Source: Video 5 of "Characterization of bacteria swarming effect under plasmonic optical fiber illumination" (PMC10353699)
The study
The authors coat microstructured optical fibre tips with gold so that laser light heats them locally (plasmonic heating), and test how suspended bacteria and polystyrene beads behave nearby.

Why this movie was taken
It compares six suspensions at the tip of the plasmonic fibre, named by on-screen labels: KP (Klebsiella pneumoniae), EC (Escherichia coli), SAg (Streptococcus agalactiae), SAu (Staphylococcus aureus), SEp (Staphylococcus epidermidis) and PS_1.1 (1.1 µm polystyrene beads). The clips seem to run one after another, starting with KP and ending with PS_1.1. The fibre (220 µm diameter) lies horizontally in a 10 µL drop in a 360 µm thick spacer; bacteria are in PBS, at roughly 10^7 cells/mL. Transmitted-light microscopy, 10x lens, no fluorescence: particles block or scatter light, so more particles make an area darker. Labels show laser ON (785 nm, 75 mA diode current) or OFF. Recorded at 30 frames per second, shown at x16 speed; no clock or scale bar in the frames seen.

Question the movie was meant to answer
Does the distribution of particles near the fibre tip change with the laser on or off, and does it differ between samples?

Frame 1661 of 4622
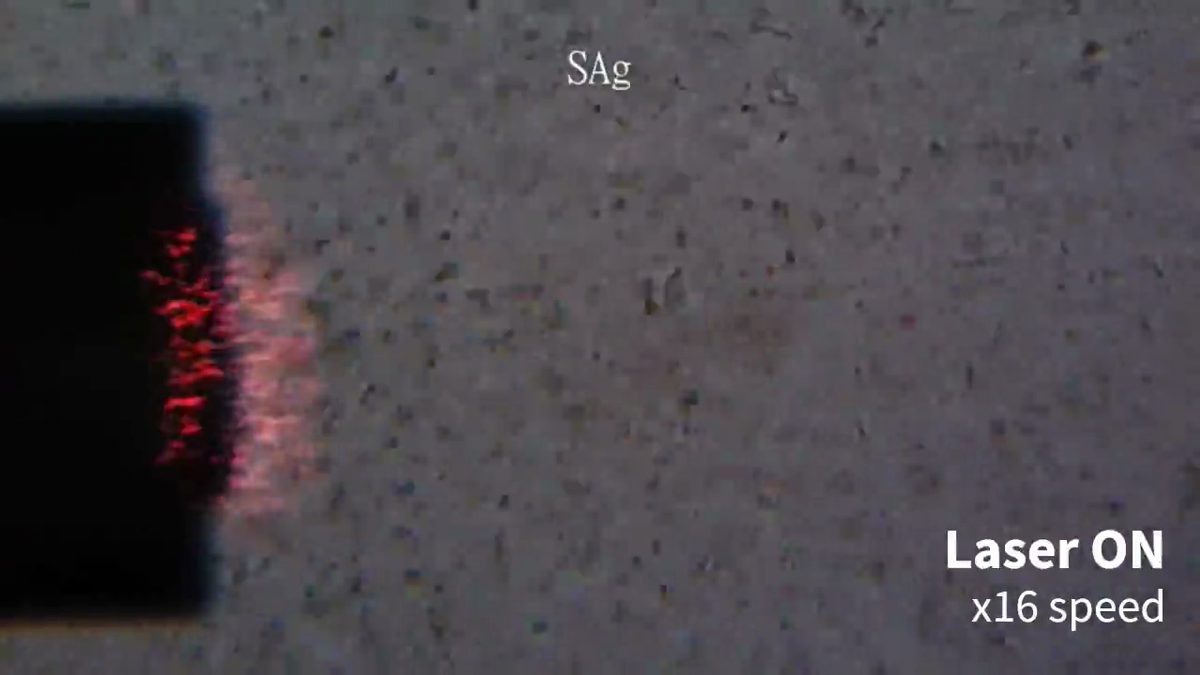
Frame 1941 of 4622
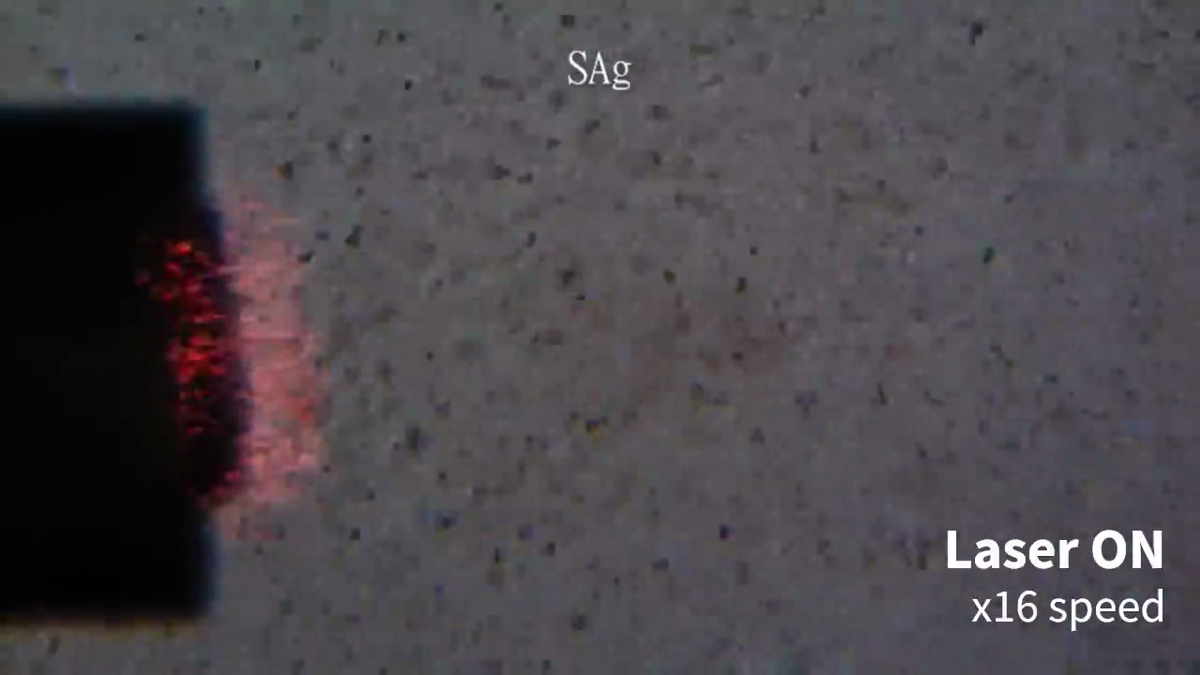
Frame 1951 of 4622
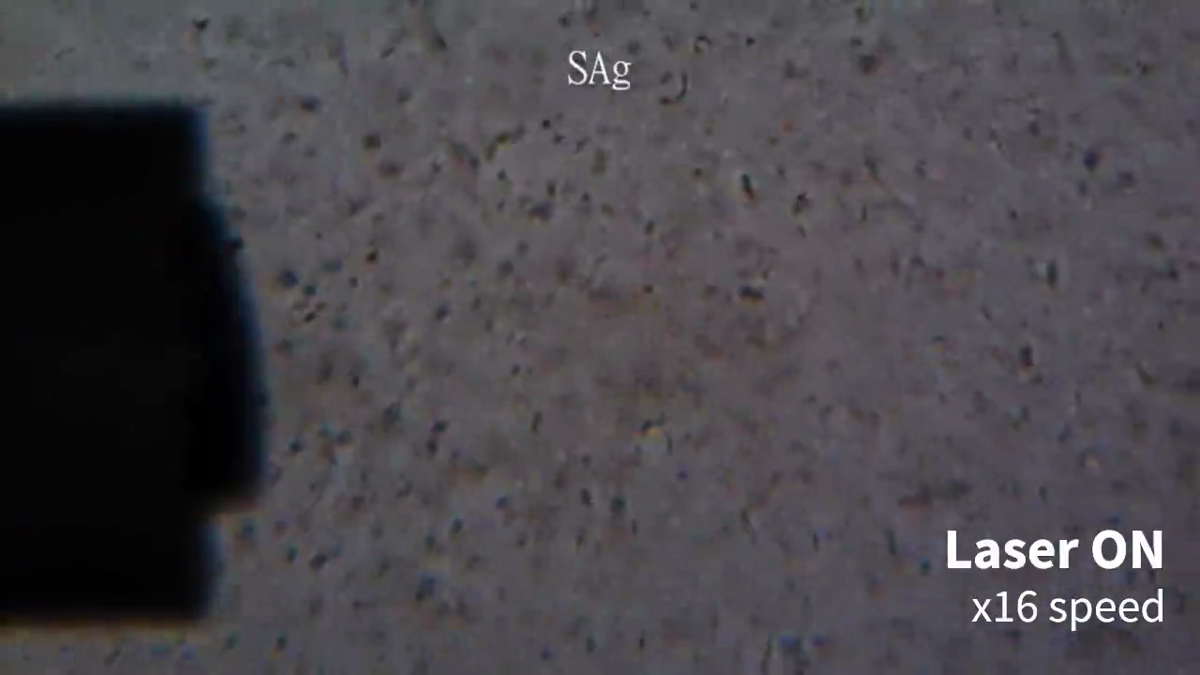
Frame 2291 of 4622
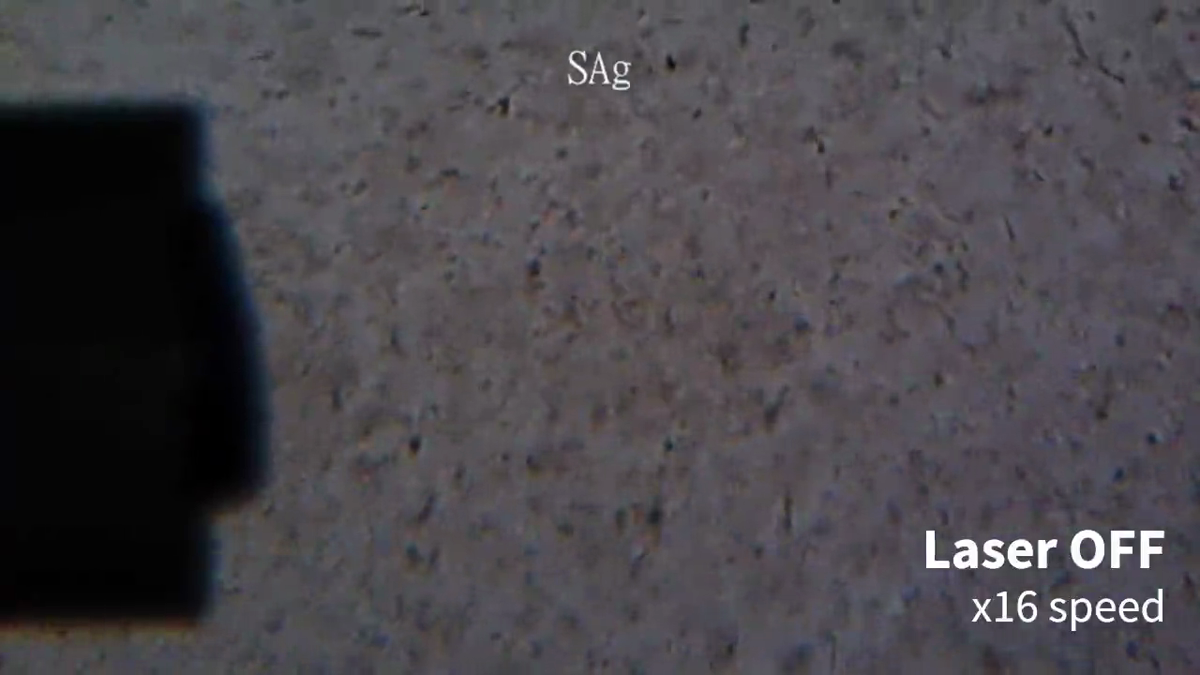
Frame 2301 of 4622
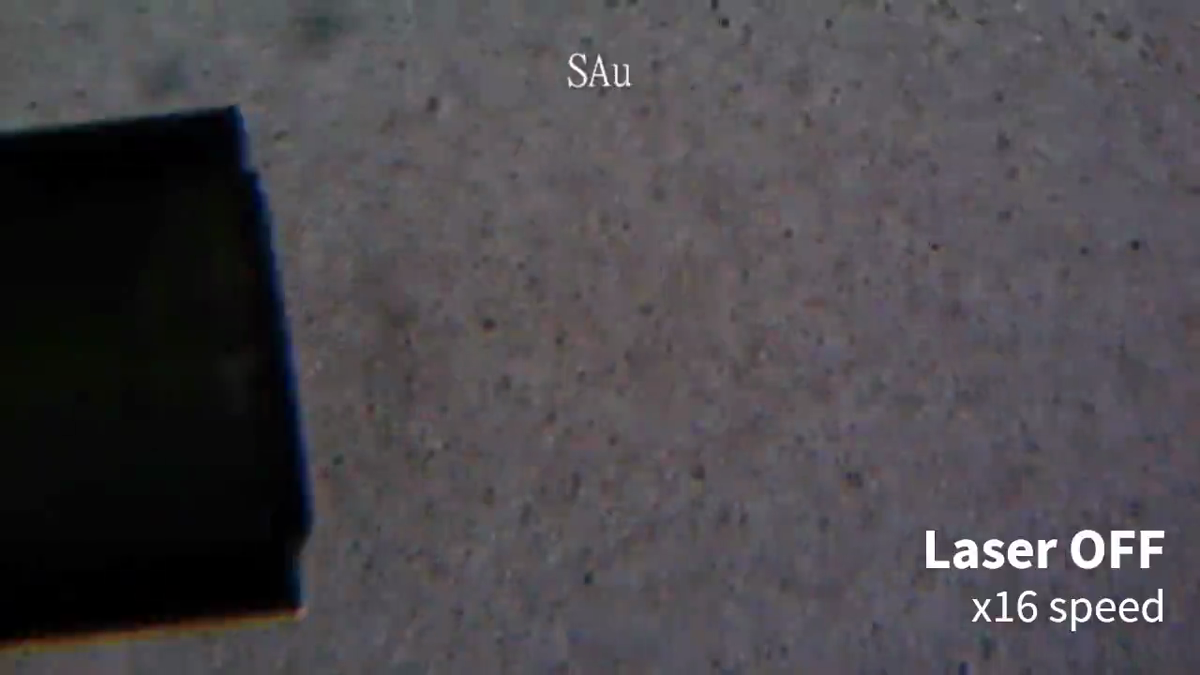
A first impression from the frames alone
A dark convex cap seems to grow on the heated face in the sample that formed no cloud, and it stays after heating. Seen in frames: early in heating (1661, 1690) the dark face stands only slightly beyond the fibre rim. By 1941 its edge bulges under the glow. Once the glow goes (1945, 1951) a rounded dark cap with a sharp lower step is exposed, and it persists to 2291 while the lower rim has barely moved. By eye, and scaled to the 220 µm fibre, the added protrusion is roughly 10-20 µm. My earlier notes treated tip shape as a fixed difference between drops. Inference: the cap could be cocci or released material stuck to the face, which would mean this species was captured on the gold rather than held off it. It could also be gold lifting from the fibre, trapped gas, or polymer or glue swelling, any of which would change heating and weaken the conclusion that S. agalactiae is not collected. Glow hides part of the edge during heating, and this tip is out of focus, so growth is likely but not certain.

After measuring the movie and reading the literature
Heated fibre tip bulges in two drops
In the Streptococcus agalactiae drop an already raised patch on the fibre face stood about 5 µm further out after laser heating than before it, and a similar rise in 1 of 5 other drops, beads without cells whose fibre also shifted, means that captured bacteria are not needed to explain it.

Most of the dark cap in the Streptococcus agalactiae (SAg) drop was there before heating. In the one kept frame before the glow (1585) it already stands about 18 µm beyond the rim, with its lower step. It looks small early in heating because the glow covers it. That part of the first reader's account is wrong.

A smaller change survives. In 44 of 44 kept frames after the glow, the lower half of the face stands more than 5 px further out than in 1585, typically 10-11 px or 4.5 µm. The gain is halved higher up and absent near the upper end, while the rim moved 1-2 px and kept its sharpness. Frame 1585 is not a blend with the preceding clip.

When the change happened is less clear. Under the glow the edge was flat until 1753, stepped by about 3 px, then rose further; about half the total gain is never seen directly. It does not keep growing after light-off. The baseline is one frame, and this is one run with one fibre.

Of the five other drops, three (EC, SAu, SEp) show no comparable rise, KP cannot be read because of its cloud, and the bead drop shows a similar one. That bead fibre also moved, so it is only a partial control, yet it shows that captured cells are not required for such a profile change.

The cause is untested. The tip carries a printed, gold-coated polymer array that stands above the rim, so a raised patch is expected. I favour further lifting or swelling of this layer, about 50%. A small fibre roll or jump remains a strong rival, about 30%: the lower step shifted by 5-10 px in height on the image and the glow-time change is partly step-like. Pure pitch does not fit. Stuck cocci are less likely, about 10%.

The paper shows the convex SAg face in Fig. 5a without comment, but does not report or plot a change in the text and figures examined. The nearest paper opened, PMC8367256, uses the same kind of fibre and, in the passages found, mentions no tip deformation. Swelling and delamination of photoresist are known.

The two non-accumulating drops are the two with changed faces, but the flow proxy in SAg matches the collecting species, so this does not challenge the paper's conclusion. Imaging tips before and after heating in cell-free buffer would decide the cause.

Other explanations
1. Fibre roll or a small jump changing the silhouette, about 30% (raised after the check). For: the lower step moved about 5-10 px in y while the lower fibre edge moved 2-3 px; the glow-time change includes a step near 1757; the bead fibre clearly moved. Against: rim moved only 1-2 px, and pure pitch would shift y=230 and y=550 by about 0.75 of the central shift, which was not seen. Roll of a wedge-shaped cap is not excluded.
2. Cocci or released material stuck to the face, about 10%. For: dark specks sit on the edge at 1945. Against: the main body precedes light, the outline is smooth, there is no further growth after light-off, and beads give a similar rise. No stain or electron microscopy.
3. Trapped gas, about 7%. Against: no shrinkage over 44 of 44 frames after light-off. Bubble optics could not be judged.
4. Refocus, clip blending or compression, about 3%. Against: rim edge width unchanged, no trace of the previous clip in 1585.

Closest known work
PMC8367256 (passages opened): the nearest paper. Same group, same kind of printed gold-coated fibre, collecting E. coli. Same: device and heating. Differs: my passage searches for damage, delamination, bubble, deform and swelling gave no tip deformation; it reports no noticeable heat damage to bacteria.
PMC11595884 (passages opened): photoresist films swell and delaminate in developer. Same: material behaviour of the kind inferred. Differs: acrylic lithography films about 0.3 µm thick, chemical developer, no fibre, gold or laser.
PMC11044591 (not opened, abstract opening): says printed polymers on fibre tips lack the stability of glass.
Left as new: only the measured profile change in 1 SAg drop and, less cleanly, 1 bead drop.

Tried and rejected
Steady growth during heating: rejected, since the edge was flat up to 1753, then stepped, then rose. Growth after light-off: not supported (a check against). First threshold tracing was corrupted by speckle and glow, and by the bright patch in PS_1.1; PS was retraced. Glow outer edge was too variable. KP edge unusable because of its cloud. Clip blending at 1585 tested and rejected. Pure pitch did not fit. Texture ratio is only a crude flow proxy.

